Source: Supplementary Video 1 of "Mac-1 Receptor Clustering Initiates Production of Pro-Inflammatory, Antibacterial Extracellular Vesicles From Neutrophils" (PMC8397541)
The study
The authors isolate neutrophils (PMNs) from the blood of healthy adults, expose them to ligands of the integrin Mac-1 (CD11b/CD18, complement receptor 3), either dissolved or coated on a surface, and examine the vesicles the cells release.

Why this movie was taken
It is one of a pair showing Mac-1 on live cells placed on two different coated coverslips. This one is the albumin (BSA, 20 µg/ml) surface; the other is coated with the Mac-1 ligand C3bi. The surface is known from the caption and file name; no label in the frames shows it. Before being placed on the glass, cells were labelled with Alexa647-conjugated anti-CD11b (clone M1/70), shown in grey: brighter means more labelled Mac-1 near the glass. Imaging is total internal reflection fluorescence (TIRF), 100x objective; the authors call it "semi-TIRF" because a perfect TIRF angle was not reached. Single panel, one image every 30 s for 20 min, no printed clock. Scale bar 20 µm.

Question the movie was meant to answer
How is labelled Mac-1 distributed on neutrophils on a BSA-coated surface, and does its pattern or brightness change over time?

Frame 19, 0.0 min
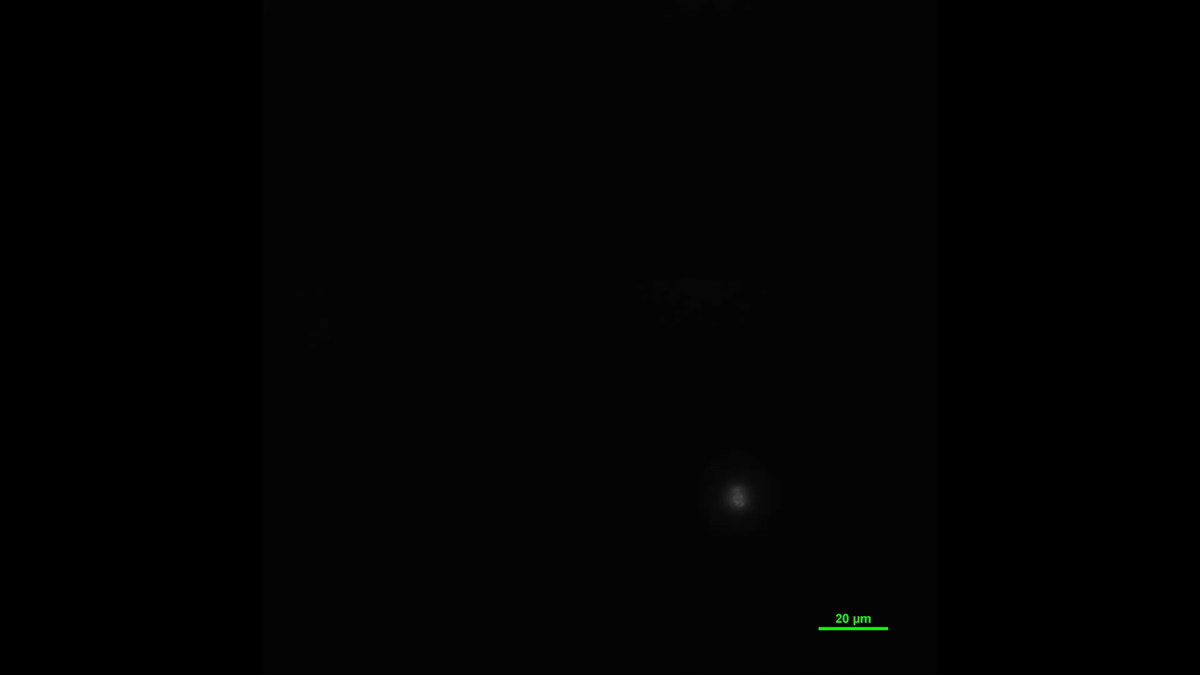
Neutrophils patrol the blood as round cells and use the integrin Mac-1 (CD11b/CD18) to grip activated endothelium and to bind targets coated with the complement fragment C3bi. Resting cells carry some Mac-1 on their surface, mostly in a bent, low-affinity form, and hold a larger store in granules. Activation signals from inside the cell extend the integrin, and ligand binding can cluster it, link it to actin and drive spreading. Here the cell meets adsorbed albumin, intended as the comparison for C3bi, although in other work albumin fixed to plastic, or denatured, is itself a Mac-1 ligand [PMC8118671]. The experiment asks whether Mac-1 stays put or reorganises without its specific ligand. Because the antibody was added beforehand, Mac-1 delivered later from granules would probably go largely unseen.

The first neutrophil has only just settled: the field is empty in the image before, and the cell now touches the glass through a mottled patch of labelled Mac-1 roughly 5–7 µm long. That is smaller than a typical neutrophil's width, so the cell is probably still rounded and resting on a limited footprint, with no visible lamella. The dim, uneven grain suggests small Mac-1 groupings or membrane folds nearer the glass; one frame cannot separate these. The surrounding haze is probably out-of-focus light from higher membrane, given the imperfect TIRF angle.

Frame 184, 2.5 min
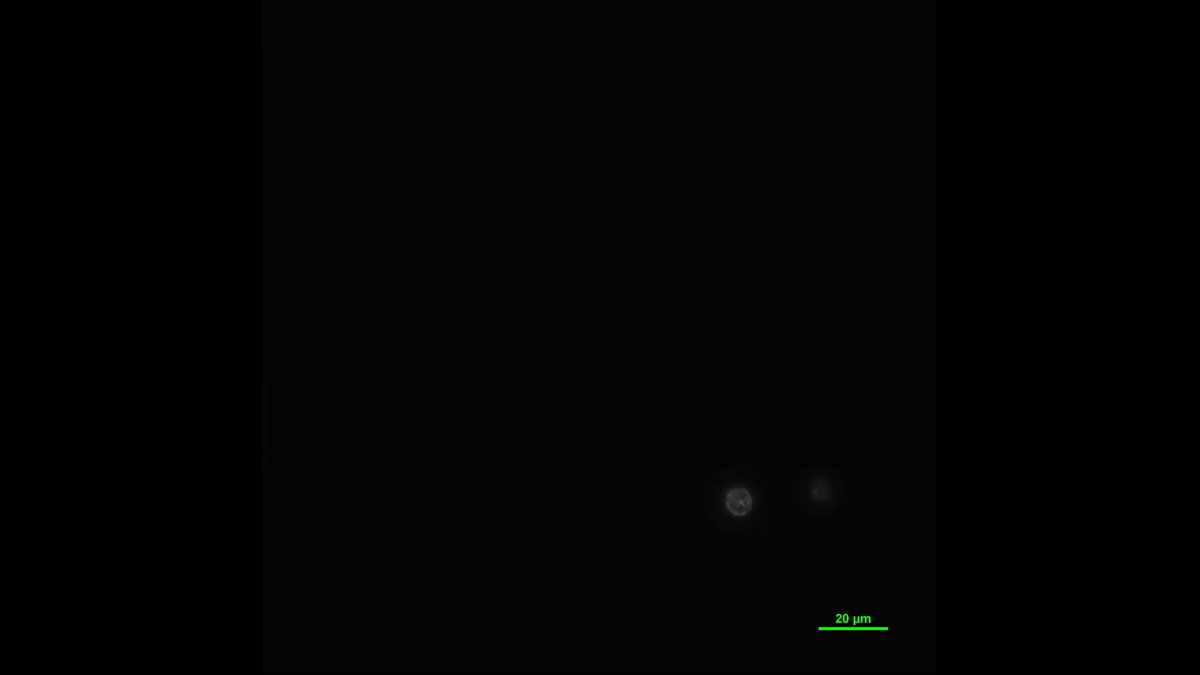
For about the first two minutes the neutrophil holds a compact contact on albumin, its mottled Mac-1 shifting without the patch clearly growing. Then, within roughly one 30-s interval, the labelled Mac-1 outlines a round disc about 8 µm across, with a brighter rim and a short bright streak inside. The cell may have flattened quickly by unfolding its wrinkled membrane, probably with actin pushing the edge, leaving Mac-1 at the margin and along remaining ruffles.

However, 8 µm is also about the width of an unspread neutrophil, and the surrounding haze tightens at the same moment. A focus shift that brings the cell's side membrane into view could therefore make the same ring. No lamella extends and the label does not brighten markedly, so this is not yet evidence of firm spreading or Mac-1 recruitment.

A second neutrophil now appears faintly nearby; its blurred signal suggests it is just settling and still mostly above the glass.

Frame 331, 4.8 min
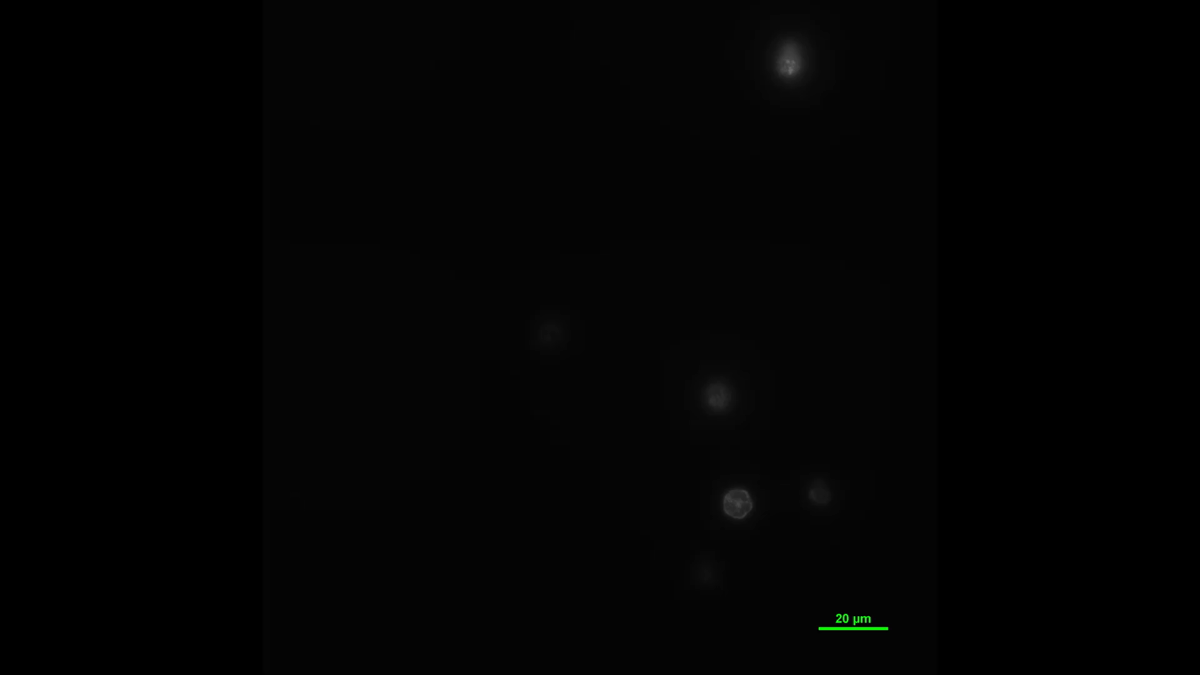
More neutrophils settle onto the albumin while the first keeps its place and spreads very slowly. Its labelled Mac-1 outlines a disc of 8–9 µm, about a tenth larger in area than at 2.5 min, with a sharper, slightly angular rim and bright lines inside that change their arrangement. These lines are probably membrane folds being remodelled by cortical actin, although moving Mac-1 clusters could look similar. The ring's persistence makes a momentary focus wobble unlikely, but a lasting refocus remains possible. Without a lamella or clear brightening, this cell's spreading on albumin is so far limited.

The second neutrophil remains small and dim, so nearness alone has not led it to flatten. A faint cell arrives at 4.2 min and three more by 4.8 min, probably by sedimentation. One newcomer is elongated and brighter, with Mac-1 spots toward one end. It may carry more labelled Mac-1, perhaps from earlier activation, or be polarised or landing tilted; appearing already bright, it does not show recruitment on albumin.

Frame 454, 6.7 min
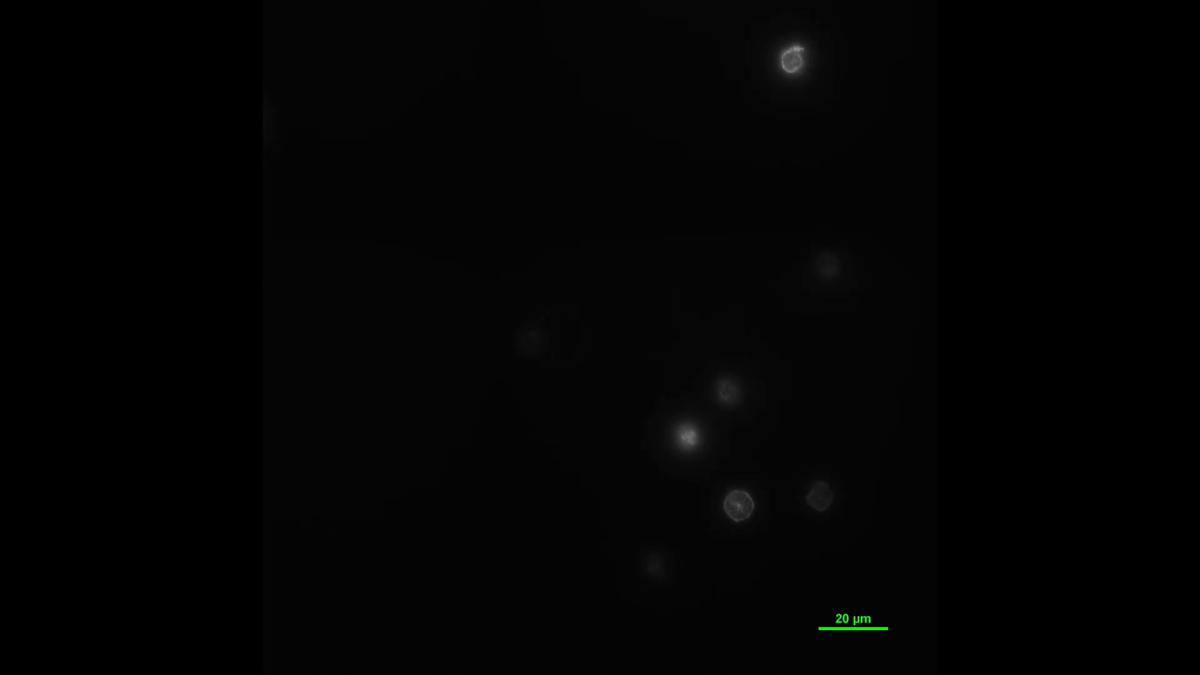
Two more neutrophils now change from a small contact to a ring-edged disc, so flattening on albumin happens cell by cell. The second neutrophil stays about 6 µm wide until 6.4 min, then within one interval becomes a dim, angular disc 8–9 µm across. The brighter, elongated cell first becomes compact, then forms a ring about 7 µm wide with Mac-1-rich clumps at one edge, opposite its earlier spots. The first cell stays sharp throughout while its contact creeps outward, now about a fifth larger in area than when its ring appeared, so a focus shift looks a less likely cause of these rings. The cells probably settle, then unfold surface membrane as cortical actin reorganises. The edge clumps could be a ruffle, a retracting tail or clustered Mac-1.

Adhesion still looks weak and uneven: one faint neutrophil slides about 14 µm, slowing as it goes, probably by drift or loose crawling. A bright newcomer lands at 6.7 min. The second cell flattens while staying dim, so its change in shape does not require strong Mac-1 enrichment.

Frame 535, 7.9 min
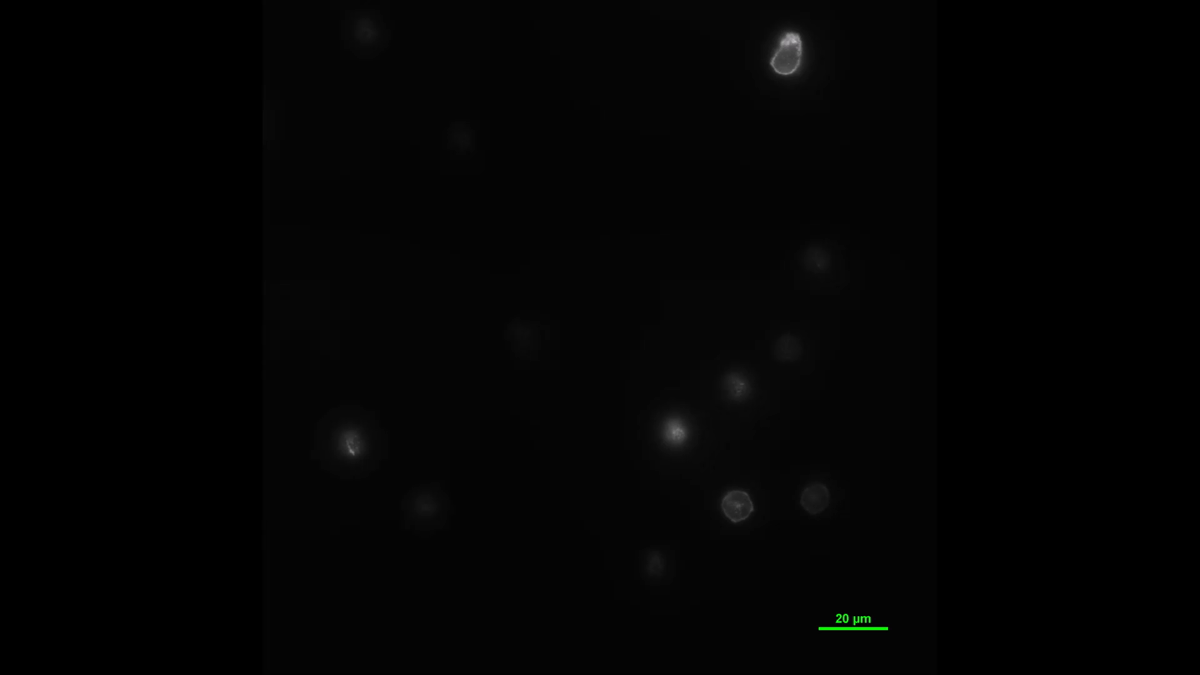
The brightest neutrophil now spreads strongly and polarises on albumin. Over about a minute its Mac-1-outlined contact grows steadily from a 7 µm ring to a pear shape roughly 12–13 µm long and 9 µm wide. The clumped end pushes outward first, by about 4 µm, then the smooth-rimmed body widens, so a simple retracting tail now looks less likely. The clumps probably mark a ruffled protrusion or a folded uropod forming; the cell's direction of travel would tell these apart. Actin probably drives the expansion, and spare membrane folds supply its area. The rim brightens, but the cell's whole near-glass signal rises by about 40% while the contact grows by about half, so prelabelled Mac-1 on membrane brought down to the glass could account for the gain without new surface delivery.

The first disc barely changes and the dim one widens slightly. The bright cell that landed at 6.7 min stays mottled and shifts about 4 µm, suggesting loose attachment. Several more cells settle, one already bearing a bright Mac-1 streak. Responses therefore differ strongly between cells, perhaps reflecting prior activation.

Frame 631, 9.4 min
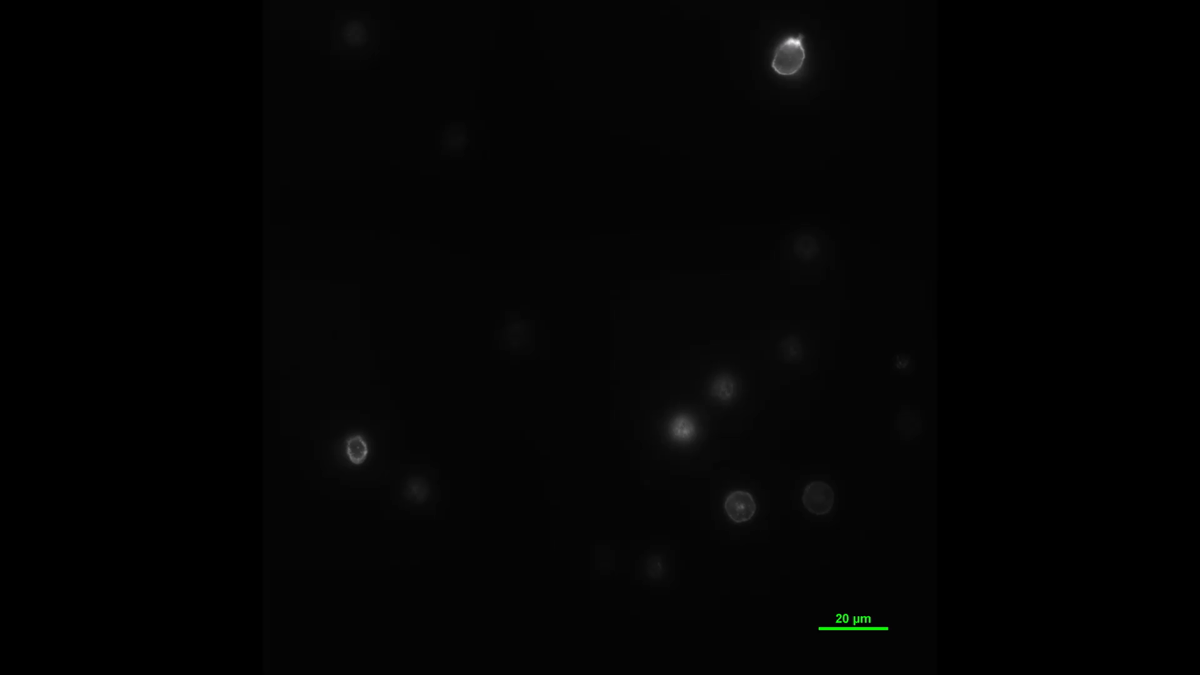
The polarised neutrophil now pulls in its Mac-1-rich end. It keeps its pear shape until 8.7 min; within about one interval the broad clumped lobe collapses into a compact, very bright cap with a short spike, while the smooth body rounds to about 9 by 10 µm. Myosin-driven contraction probably gathers folded membrane there, concentrating Mac-1 at a uropod-like rear. This weakens the ruffled-front reading, although the opposite edge hardly advances, so migration is not established. The cell's total near-glass signal does not rise as the cap forms, so packing of prelabelled Mac-1 explains the bright cap better than new delivery.

The neutrophil with the Mac-1 streak flattens too. Its streak breaks into clumps by 8.4 min, which give way to a small ring by 8.9 min that widens to roughly 6 by 8 µm, as expected if membrane folds unfold into the contact edge. Two nearby bright cells stay mottled and hazy, so abundant label does not guarantee flattening. The first disc holds steady; the dim one grows a corner, then rounds up with a contact nearly a fifth larger than at 7.9 min. A small speckled contact appears at 8.9 min, probably another arrival.

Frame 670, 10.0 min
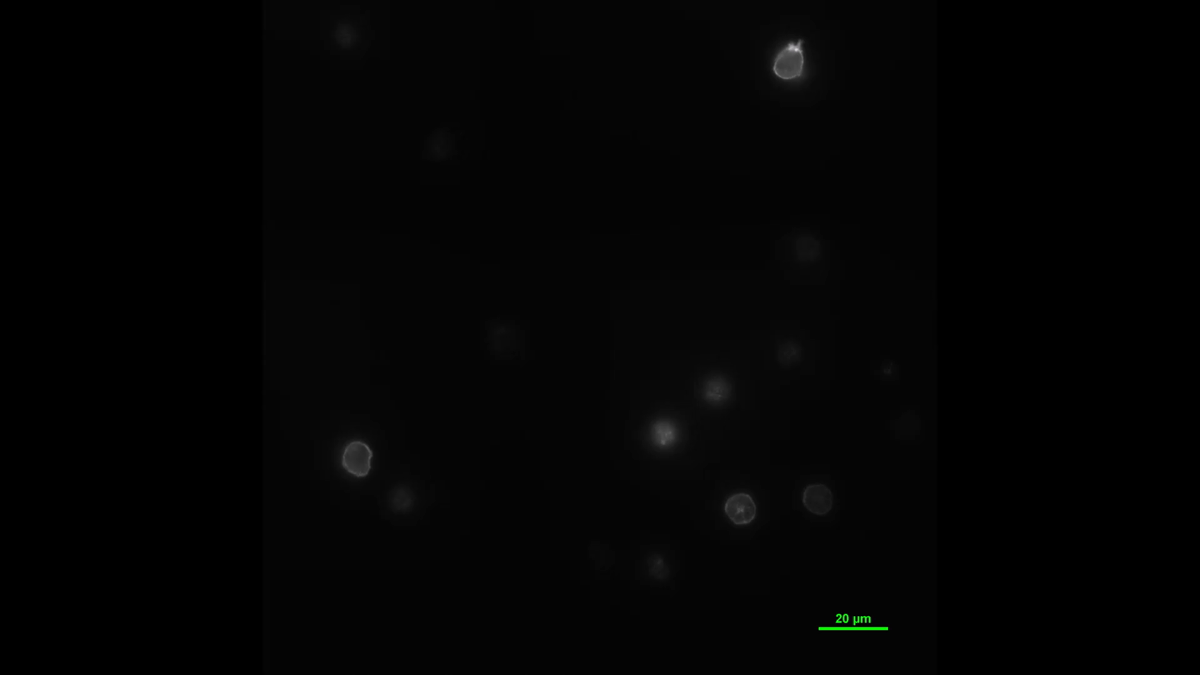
The neutrophil that had carried the Mac-1 streak keeps spreading, and flattening now marks out the cells that hold their place on albumin. Its contact grows from roughly 6 by 8 µm to 9 by 10 µm. Most of the growth comes early, through a small lobe that pushes out at one edge and then merges into a smoother, notched outline. The inner clumps are gone and Mac-1 forms a thin rim around an even interior, as expected if actin pushes the edge out while surface folds open.

The hazy, mottled neutrophils instead slide about 2–6 µm in a common direction, while the ring-edged cells barely shift. That points to fluid drift of loosely held cells and weakens the earlier suggestion of crawling.

The polarised neutrophil narrows its Mac-1-rich cap into clumps and a spike, consistent with continued contraction at a uropod-like end. Its body moves only about 1 µm away from the spike, partly shared with neighbours, so migration remains unproven.

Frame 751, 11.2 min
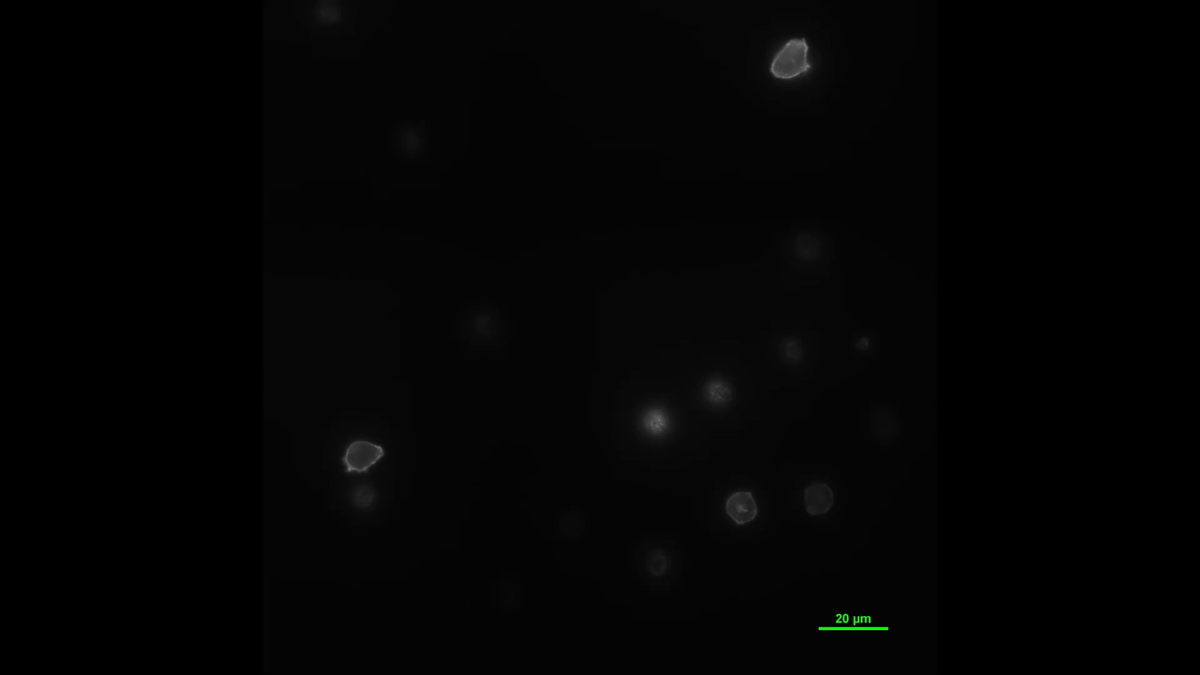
The two most strongly spread neutrophils now remodel their edges without leaving their places on albumin. The cell that once carried the Mac-1 streak pushes out a lobe by 10.4 min, which lengthens and then sharpens to a Mac-1-bright point, stretching the contact to about 11.5 µm. Small spikes appear along the opposite side, which stays put. Actin probably drives the protrusion, while the spikes may be retraction fibres or fixed anchors.

The earlier polarised neutrophil reopens its Mac-1-rich cap: the clumps thin into a nearly continuous rim as the contact widens into that end, while a new spike stands out on its flank from 10.4 min and blunts to a corner. This weakens the uropod reading, because the cap behaves as a reversible store of folded membrane. The contact grows by about a fifth while the total near-glass signal rises only about 7%, which fits packed prelabelled Mac-1 spreading out again.

A dim neutrophil beneath the bright mottled pair forms a ring about 6 µm wide, probably starting to flatten. Most faint cells drift 7–11 µm in roughly the same direction as before, but several hazy cells barely move, so some hold without visible flattening.

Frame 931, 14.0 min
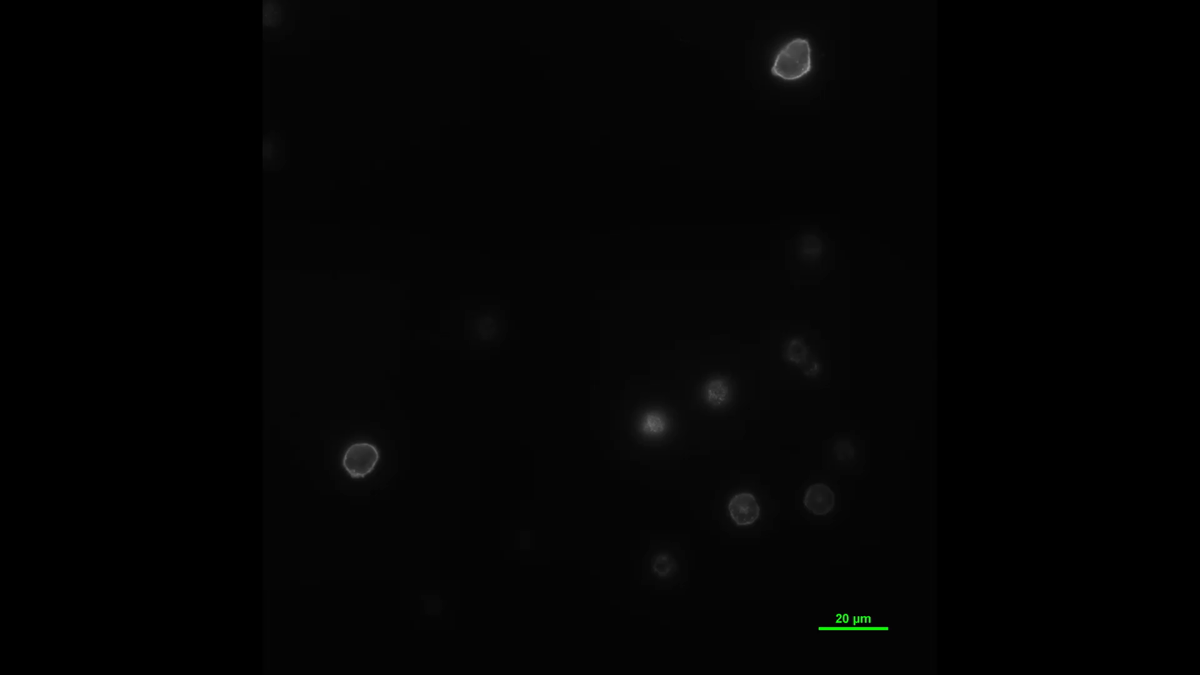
The neutrophil that once carried the Mac-1 streak withdraws its protrusion almost at once, so extension on albumin is exploratory rather than committed. Within one interval the pointed end collapses back while the opposite side holds, and the spikes there vanish too, which argues against durable anchors. The cell rounds to about 10 µm and stays put. Actomyosin contraction or weak adhesion probably let the tip recoil. A few Mac-1 clumps return to its edge by 14.0 min.

The earlier polarised neutrophil smooths its spiky side, then forms a small Mac-1-bright corner at the opposite end without travelling, so its polarity is unstable. The dim disc stretches to an oval with a central spot at 12.4–13.3 min, then rounds again, while the first disc simply keeps the central Mac-1 spot it already had.

Loose cells take two courses. The faint cell beside the former streak cell slides more than 20 µm and leaves the field, but another drifting cell comes to rest about 15 µm from the dim disc, so loose attachment can end in arrest. The small speckled contact drifts about 14 µm to a dim neutrophil and brightens to sharp spots beside it at 12.9–13.3 min, as if pressing closer to the glass; that neutrophil forms a ring about 6 µm wide by 13.7 min. The bright pair stay mottled, with no clear Mac-1 gain.

